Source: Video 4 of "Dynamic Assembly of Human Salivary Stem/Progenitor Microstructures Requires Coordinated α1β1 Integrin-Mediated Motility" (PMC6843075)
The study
The authors isolate human salivary stem/progenitor cells from healthy parotid gland tissue of surgery patients, encapsulate them in a protein-free hyaluronate-based hydrogel, and use time-lapse imaging, immunostaining and integrin knockdown or blocking to study how multicellular structures assemble and reorganize and how basement membrane forms around them.

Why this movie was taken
It follows two neighbouring multicellular structures, given as 167 µm and 74 µm in diameter, in the hydrogel. No knockdown or blocking treatment is stated. It is a single greyscale view. The paper describes brightfield live imaging at 37°C, and no fluorescent marker is stated; the frames look edge-enhanced, but this processing is not described. The paper takes the boundary between a large structure and the gel to include the basement membrane. The printed clock runs from 00:00 to 02:24 h over 145 frames, so about 1 min per frame. Scale bar 100 µm. The age of the culture is not stated.

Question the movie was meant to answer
How do the size, shape and boundary of each structure behave over time?

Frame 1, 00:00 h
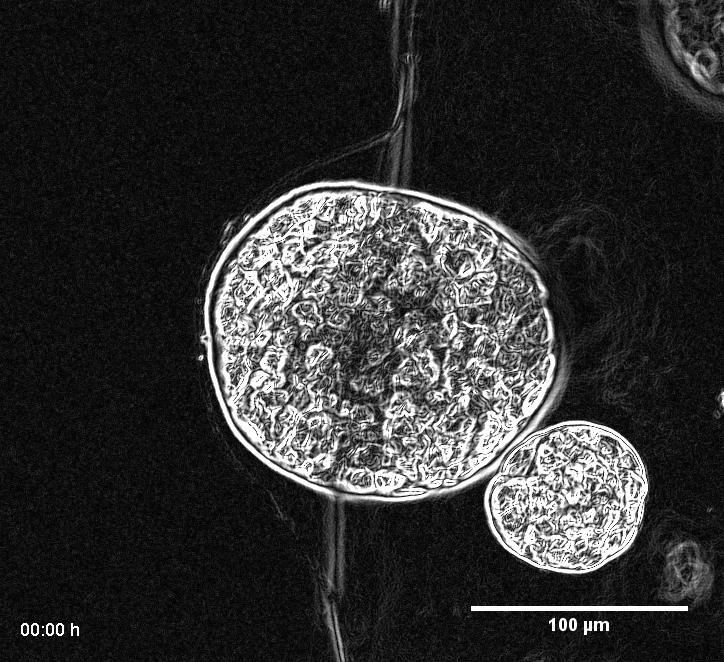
Each of these two structures is a cluster of human salivary stem/progenitor cells, held together by cell–cell adhesion and enclosed by a hyaluronate gel that presents no protein ligands of its own. Any basement membrane must therefore come from the cells, and in epithelia generally, secreted laminin and collagen IV assemble into a sheet that outer cells grip through integrins. That sheet can resist outward pressure from growth or fluid, while actomyosin in the cells pulls inward and drives rearrangement. The movie asks how this balance plays out in a large and a small structure over 2.4 hours, long enough for movement and shape change but short for much growth by division.

At the start both structures are compact and intact. The larger is a slightly flattened oval with a smooth, continuous rim, the boundary the authors take to include basement membrane; brightfield cannot separate matrix from the cell edge or gel interface. Elongated cells lie along its lower margin, suggesting a flattened outer layer under tension. Its fainter centre is probably tissue thickness and focus, as no clear lumen is visible. The smaller neighbour is rounder, with shallow indentations where peripheral cells bulge, and it sits almost against the larger one without evident fusion. Whether either is moving cannot be judged yet.

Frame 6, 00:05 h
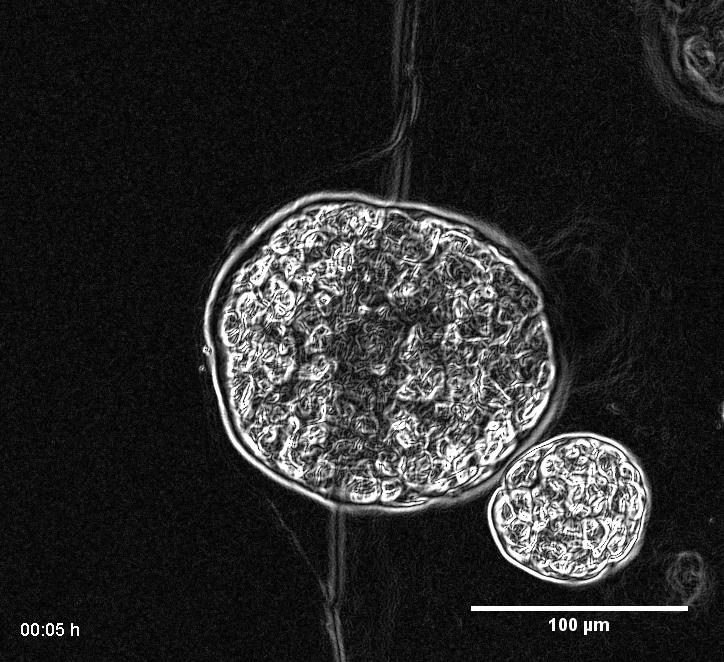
Both structures hold their overall size over these five minutes, so the forces on their boundaries are close to balanced. Neither swells or shrinks measurably, and the pair stays side by side without fusing. Their small shared displacement is not migration, since debris in the gel and a neighbouring structure shift the same way.

Inside, the cell outlines change from minute to minute in both structures. The cells are probably shifting and reshaping against each other through actomyosin and remodelling adhesions, but focus also drifts, so individual neighbour exchanges cannot be confirmed. The larger structure's rim now stands farther from the cell outlines along its upper left side, while the notch on its right margin persists. That could be outer cells pulling slightly inward beneath a matrix-containing boundary, but a changed focal plane would look similar. Rounded cells now show along its lower margin, which weakens my earlier suggestion of a flattened outer layer under tension.

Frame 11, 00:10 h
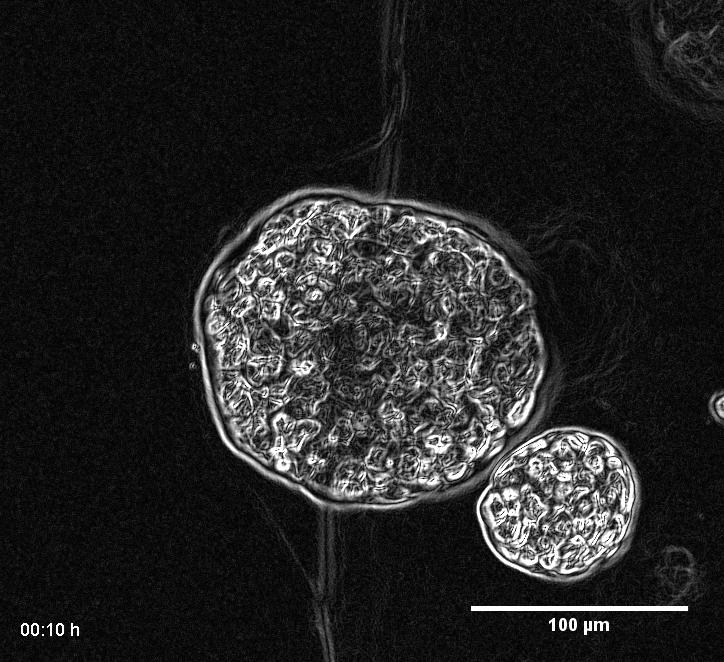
Both structures keep their overall size while their boundaries bend locally, so cells are probably pulling or pushing on small stretches of a pliable edge rather than changing the whole volume. In the larger structure, the shoulder on the side away from its small neighbour flattens and dips slightly. The cell margin beneath it has become a straighter line, still separated from the outer rim. This modestly favours my earlier idea of outer cells drawing inward under local actomyosin tension, although focus drift remains an alternative. A shallow kink also forms on the lower flank, while the older notch on the opposite side persists.

The smaller structure becomes slightly more angular next to the larger one, probably as its edge cells change shape. The two still share no visible cell bridge. Interior outlines keep changing within minutes, consistent with cells rearranging, but individual cells cannot be followed well enough to show coordinated rotation or neighbour exchange.

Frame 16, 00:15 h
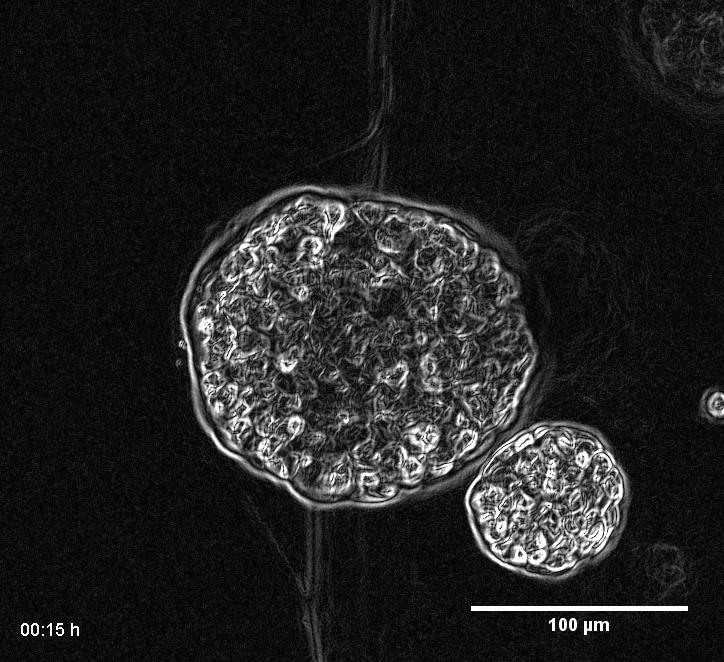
The outer cells of the larger structure are reshaping along the inner side of a boundary that stays largely smooth. Facing away from the small neighbour, the rim still stands off from the cells and its earlier dip has eased, so that bend was probably a short-lived, elastic deformation. Along the upper edge on the neighbour's side, the cell margin becomes more scalloped as separate rounded cells bulge out. From about 00:12 h, a wedge-shaped cell profile also appears at the upper margin beside a darker gap and persists. It could be a cell drawing inward under actomyosin tension, or one coming into focus.

Several interior cell profiles stay recognizable and move only with the gel and its debris, so this interval gives no sign that the cluster rotates as a whole; the rearrangement looks local. The smaller structure loses some of its angularity while keeping its diameter. Neither structure swells or shrinks measurably, and they remain unfused.

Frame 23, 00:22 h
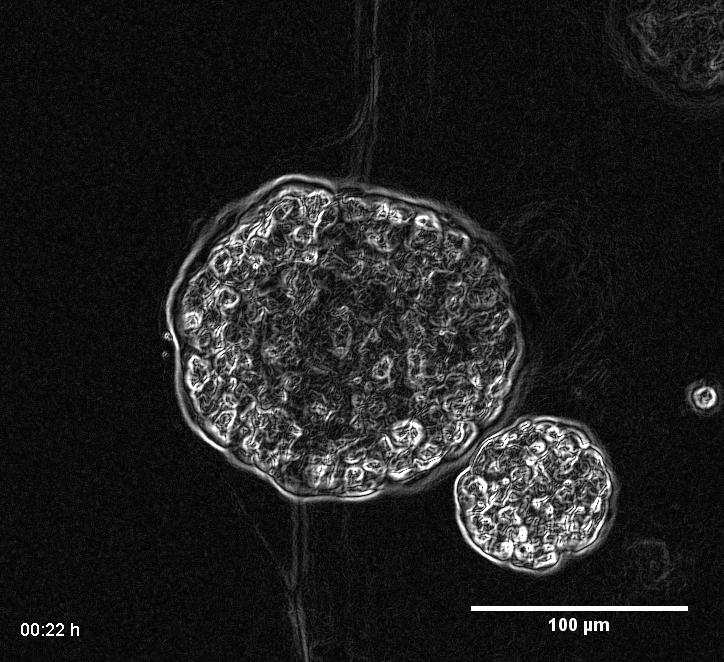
The boundary of the larger structure now folds at discrete points, so its edge cells are probably pulling inward at some spots while neighbours bulge between them. A small cleft opens in the upper rim, just above the wedge-shaped cell noted earlier, and the shoulder beside it rises into a blunt corner by a few micrometres. From about 00:18 h a second shallow dip forms on the flank facing away from the small neighbour. Dark gaps run inward from both, as expected where cells separate or contract beneath a pliable edge. Because the outline itself bends, a change of focus alone explains this less well.

A large rounded cell near the lower margin keeps roughly its place as others change around it, so rearrangement still looks local, without whole-cluster rotation. In the smaller structure, elongated edge cells facing the larger one give way to rounder profiles, and a notch sharpens on its lower far side. Both diameters stay essentially constant, so shape is changing without measurable growth or shrinkage.

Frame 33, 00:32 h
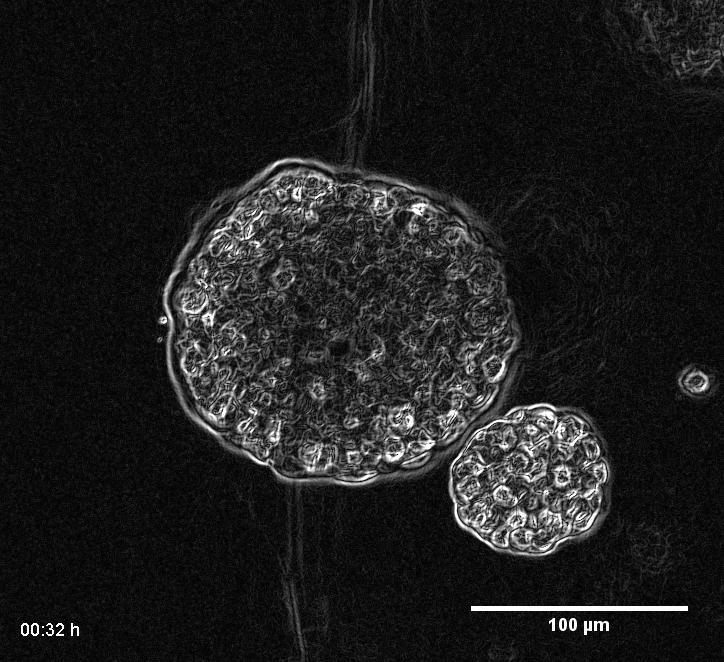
The boundary folds prove reversible: cells that had pulled apart or contracted at the edge of the larger structure close up again within minutes. The wedge-shaped cell at its upper margin persists until about 00:27 h, then gives way to rounder profiles as the dark gap beside it disappears, and only a shallow dip remains in the rim. The gap below the flank fold has also gone and that edge is smoother, while the kink on the lower flank sharpens into a small step. This fits brief, local contractions under a pliable, elastic boundary, though focus still limits what the interior shows.

In the smaller structure, the single deep notch is replaced by shallow scallops around much of the rim, each probably one edge cell bulging between its neighbours. Its inner cells appear rounder and more distinct. Both structures keep nearly constant diameters and remain unfused, and their shared shift follows the gel, so cells remodel the edges without measurable growth or migration.

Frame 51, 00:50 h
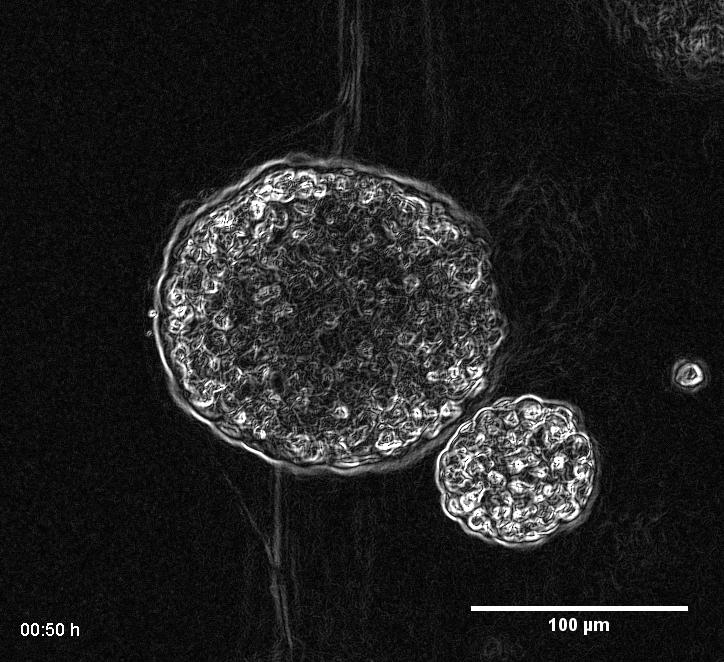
The larger structure rounds out its outline and begins to draw inward slowly, as edge cells relax or shift beneath a pliable boundary. The sharp step on its lower flank disappears first, within about three minutes, while the blunt upper corner lasts until at least 00:38 h and then eases into a low bulge by 00:50 h. Over the same 18 minutes its mean diameter falls from about 153.5 to 151 µm, mostly across its shorter axis. Losing the two projections explains part of this, and slow focus drift may add to it, but the decline is gradual. Shared actomyosin tension could be squeezing water out; in tumour-cell aggregates under outside pressure, most of the lost volume is water drained from the matrix between cells (PMC8064752). Local folds still come and go separately, suggesting independent contractions around the rim.

The smaller structure keeps its diameter and scalloped rim, but the scallops change shape as its edge cells bulge and flatten. In both, interior cell profiles turn over too fast to follow between views. The pair stays close but unfused and drifts together with nearby gel features, which argues against active migration.

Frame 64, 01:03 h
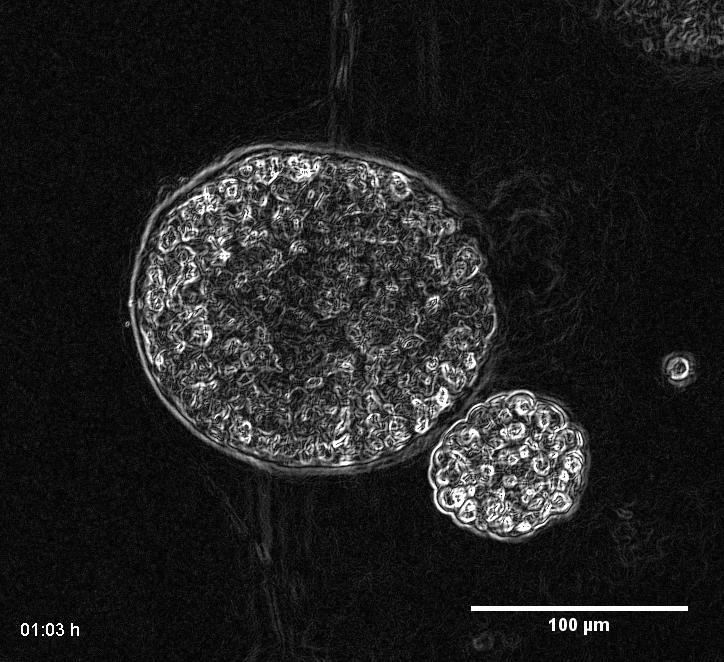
The larger structure abruptly reverses its slow inward draw and swells, pulling its boundary smooth. It continues to shrink until about 01:00 h, reaching a mean diameter near 148 µm, with shallow bumps and a blunt upper shoulder. By 01:03 h it is about 7% wider, on both its long and short axes, and most bumps have gone. The gel confirms a real push: debris on the flank away from the small neighbour moves outward about 7 µm, and the strand above the cluster about 5 µm, beyond the drift shared by distant debris and a third structure. A focus change cannot do that.

This is far too fast for cell division. The cells may have relaxed actomyosin tension, releasing the compressed cluster and the strained gel around it. If volume rises, as growth on both visible axes suggests, water must also enter, either between the cells or into them; flattening along the unseen axis is the alternative. No lumen is visible to decide. The unbroken outline suggests that the boundary unfolds and stretches without rupturing.

The smaller structure stays within about 3% of its earlier diameter while its edge cells become rounder and more distinct, so the expansion is specific to the larger one rather than gel-wide.

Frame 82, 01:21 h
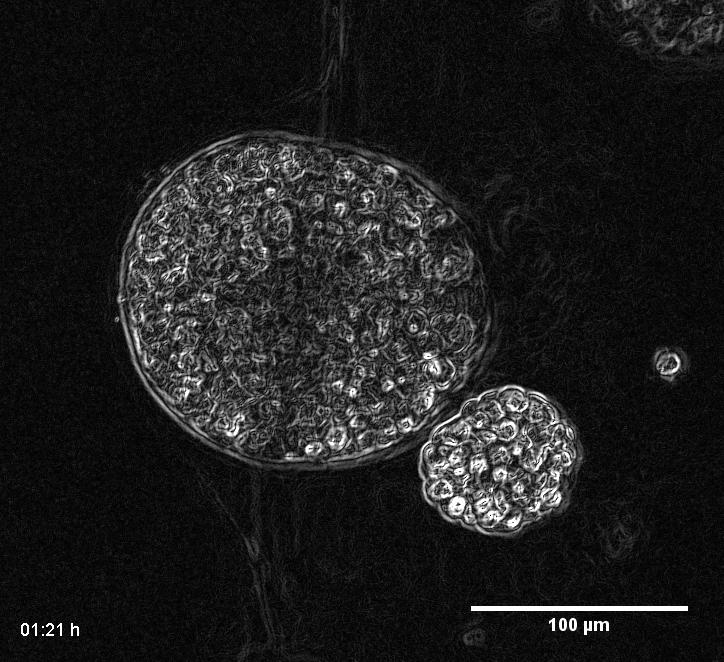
The larger structure finishes swelling within two more minutes and then recoils, so its boundary and the surrounding gel behave like a stretched elastic body that relaxes partway. It peaks near 170 µm mean diameter at about 01:05 h, roughly 14% above its minimum around 01:00 h. If its depth scaled likewise, volume rose by nearly half within about five minutes. It then draws in without a break, to about 164 µm by 01:11 h and 161 µm by 01:21 h, losing some 40–50% of the gain in diameter. The gel follows: flank debris and the strand above the cluster were pushed out by roughly 11–12 µm at the peak and return by about 4 µm. Fluid could be leaving again, or the cells could be regaining tension.

Along its outer upper flank, cells now fill the space that separated them from the smooth rim, as expected if the tissue presses outward. Its interior pattern is replaced during the swelling, by cell movement or a shift in focus, but from about 01:12 h several rounded cells keep their places, arguing against rotation of the whole cluster.

The smaller structure keeps its diameter and scalloped edge, so this episode remains specific to its neighbour.

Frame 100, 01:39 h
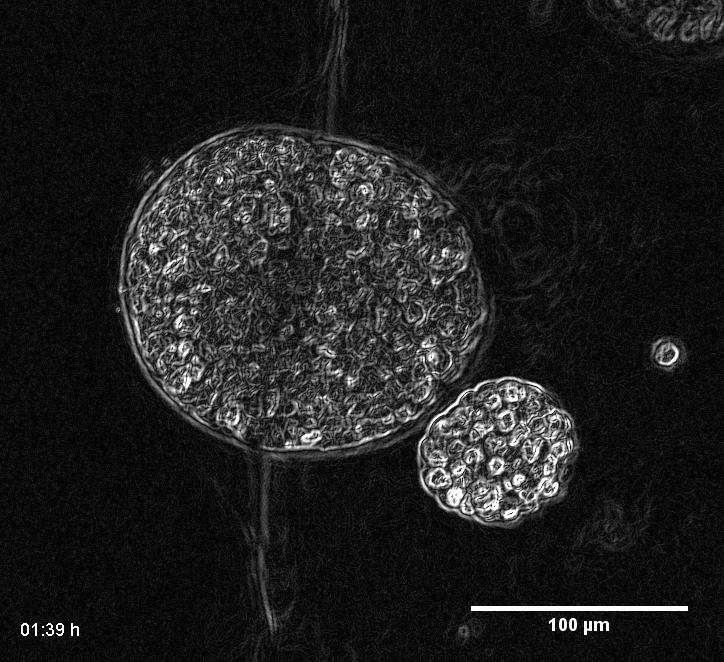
The larger structure's recoil slows almost to a stop: its mean diameter falls by only about 1%, from roughly 161 to 159 µm in 18 minutes, so outward pressure and boundary tension are close to balanced at a size between its minimum and its peak. Its cells meanwhile rework the edge locally. By about 01:30–01:33 h the cell margin facing the small neighbour indents between two edge cells. The outer rim stays continuous, with only slight dents, so these cells are probably contracting or loosening contacts beneath a boundary that still holds. A dark gap between cell groups beneath the upper rim looks deeper from 01:27 h, but the whole field refocuses in that single frame, so the gap may only have come into view.

A large rounded cell near the indentation keeps its place, as do several edge cells in the smaller structure, apart from drift shared with the gel. Neither cluster therefore rotates measurably over this interval. The smaller structure also keeps its size to within a few percent, with a shallowly scalloped rim and inner cells shifting only slightly, and the two remain unfused.

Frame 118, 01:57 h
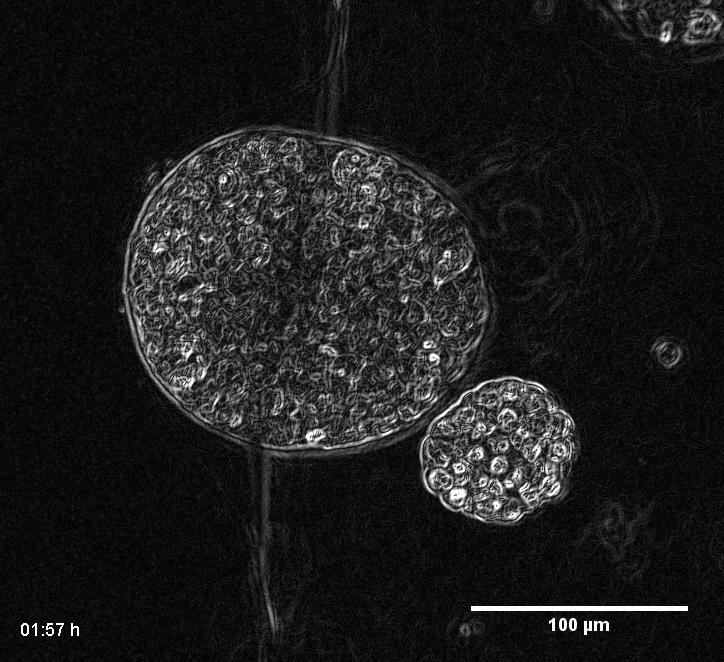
The larger structure holds its partly recoiled size for another 18 minutes, drawing in by no more than about 1%, so outward pressure and boundary tension stay balanced. The slight inward shift of its outer flank now matches distant debris, so it is mostly drift of the gel. Its edge cells close the indentation on the neighbour's side, leaving a smoother margin by 01:57 h. Probably they relaxed or re-formed contacts, as in the earlier reversible folds. The darker gap beneath the upper rim persists, with a rounded cell group beside it.

Inside, the large rounded cell near the neighbour gives way to smaller bright profiles by about 01:45 h. A teardrop-shaped cell holds its place until 01:54 h, then is lost as a cell above it gains a clear tapered end. A neighbouring structure sharpens meanwhile, so focus could account for much of this change. A bright cell at the lower margin and several cells in the smaller structure stay put, again arguing against rotation. The smaller structure keeps its diameter and scalloped rim.

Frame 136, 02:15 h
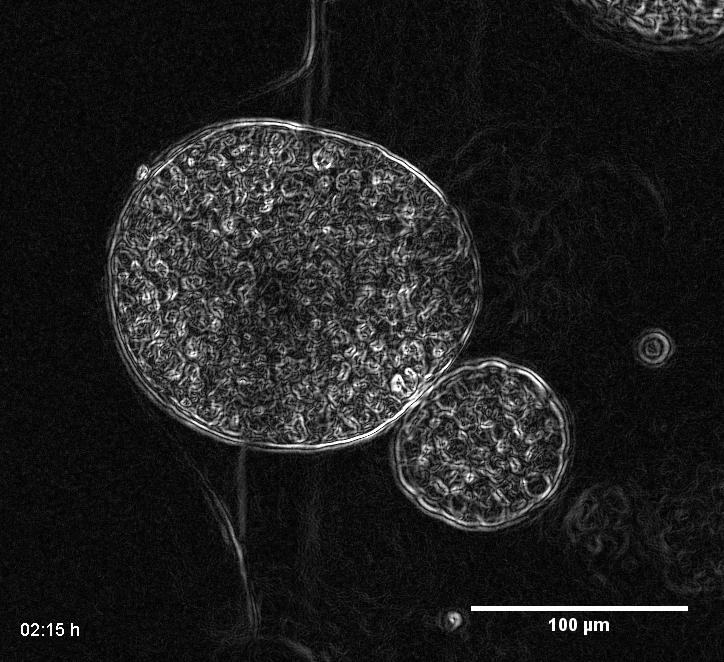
The smaller structure now expands abruptly, as its larger neighbour did about an hour earlier, so each can swell while the other holds its size. Its diameter stays within about 3% until 02:06 h, near 67–69 µm, while the scallops along its far side sharpen. It reaches about 77 µm by 02:08 h and 80 µm by 02:09 h, roughly 16% wider and almost circular. If its depth changed likewise, that is more than half again in volume within three or four minutes. It then eases back by about 3% and holds, a smaller recoil than its neighbour's.

The rim smooths as it widens, as expected if edge cells relax their contraction and internal pressure pushes a slack boundary outward; such a gain in volume would also need rapid water entry, though no lumen is clear. Division cannot act this fast. The field refocuses at 02:09 h and alters the interior pattern, but most of the widening comes before that, and the larger structure's size stays within about 2%, so a focus artefact is unlikely. The separate timing suggests each cluster controls its own tension or fluid balance.

The expansion presses the smaller structure against its neighbour in this view, yet their boundaries remain distinct, with no visible fusion.

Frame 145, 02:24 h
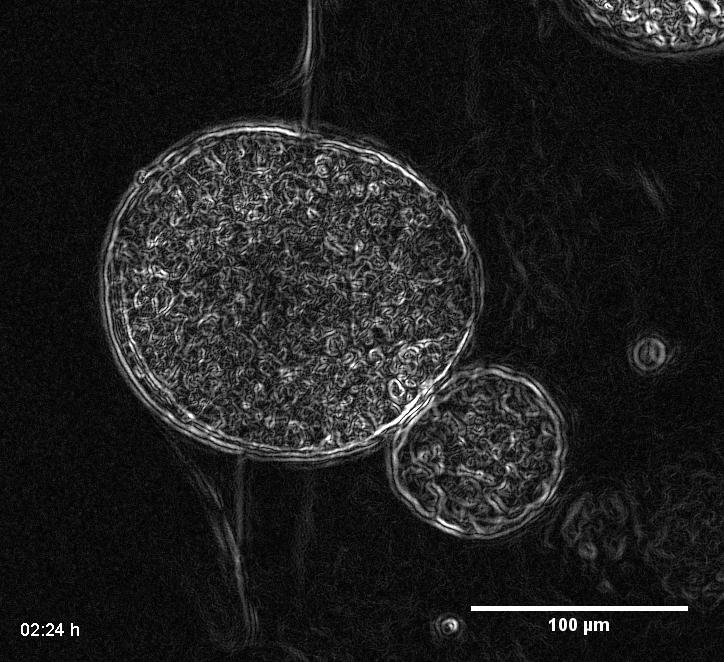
The smaller structure keeps its expanded diameter to the end of the movie, so its new balance between outward pressure and boundary tension has lasted about 15 minutes and survives a clear change of focus. Its rim becomes scalloped again from about 02:20 h while its size stays nearly constant, so edge cells are probably bulging individually under a boundary that remains pliable.

The larger structure appears 2–3% bigger, and its rim splits into an outer line and an inner cell margin along its lower flank. Cells pulling slightly away from the boundary could do this, but debris and a third structure change sharpness at the same time. The strand above the cluster, which its earlier swelling pushed outward, does not move outward now. Defocus is therefore the likelier cause, in contrast to the real expansion after 01:00 h.

A bright cell beside the contact zone keeps its place, arguing against whole-cluster rotation. The structures stay pressed together in this view, with no visible fusion. Over 2.4 hours, edges remodel locally and reversibly, while each cluster changes size mainly in one abrupt outward step, followed in the larger one by a slower partial recoil.

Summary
Salivary stem/progenitor cells hold each cluster together through mutual adhesion. The clusters probably set their size by balancing outward pressure (from cell packing, fluid or both) against actomyosin tension and a boundary that may include basement membrane; none of these forces was measured here. In the first half hour, edge cells in the larger cluster bulged, pulled apart and closed up again while its mean diameter stayed near 154 µm. It then shrank slowly to about 148 µm by 01:00 h. The small cluster's rim turned scalloped as its edge cells bulged.

From about 01:01 to 01:05 h the larger cluster swelled by roughly 14% in diameter, smoothed its rim and pushed nearby gel outward by about 11 µm. It recoiled to about 161 µm by 01:21 h and about 158 µm by 01:57 h, and the gel moved partway back. The smaller stayed near 67–69 µm until 02:06 h, then widened by about 16% within three minutes, eased slightly and held. Division is too slow to explain either step; relaxed contraction together with water entry could. The clusters ended in apparent contact, unfused, with no sustained whole-cluster rotation detected.

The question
The movie answers this largely for the plane it shows. Both clusters stay rounded with continuous rims, while edges change locally, often reversibly. Size changes by slow contraction, abrupt swelling and partial recoil in the larger cluster, and by one abrupt swelling in the smaller.

By 01:57 h the larger cluster is only 2–3% wider than at 00:00 h, so most of its swelling restored and overshot size it had lost. Its further apparent growth by 02:24 h is probably defocus, since the strand beside it does not move outward. The smaller ends roughly 12% wider than it began. One plane cannot give true volume, nor can brightfield identify basement membrane.

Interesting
First, the two clusters swell about an hour apart, so no single gel-wide event caused both; each may control its own tension or fluid balance. Yet another cluster in the same study (Movie S3) shrinks by about 6% and then swells by about 10% from 00:59 to 01:06 h on its own clock. If it was filmed in the same session, a shared trigger that only some clusters were ready to answer is possible; the session is not stated. Confidence is high for the swelling and low for mechanism. Volumetric imaging of membrane-labelled cells, with an extracellular dye and myosin or ion-transport inhibitors, would test this.

Second, edge dents recover within minutes and the scallops keep changing shape, suggesting brief contractions of single cells beneath an elastic boundary. Confidence is moderate for the shape changes and low for the cause. Live myosin and laminin labels, plus laser cuts in the rim, could separate cell tension from matrix elasticity.

Third, the gel strand above the larger cluster is pushed outward as it swells and returns partway as it recoils, while distant gel only drifts. This suggests that the cluster loads an elastic surrounding, which may store energy during contraction and resist expansion. The strand's kink fades mid-movie and returns with a refocus at 02:09 h, so its shape is not evidence of strain. Confidence is moderate for the displacement and low for what the strand is. Embedded beads, matrix staining and cell-free gels would help.

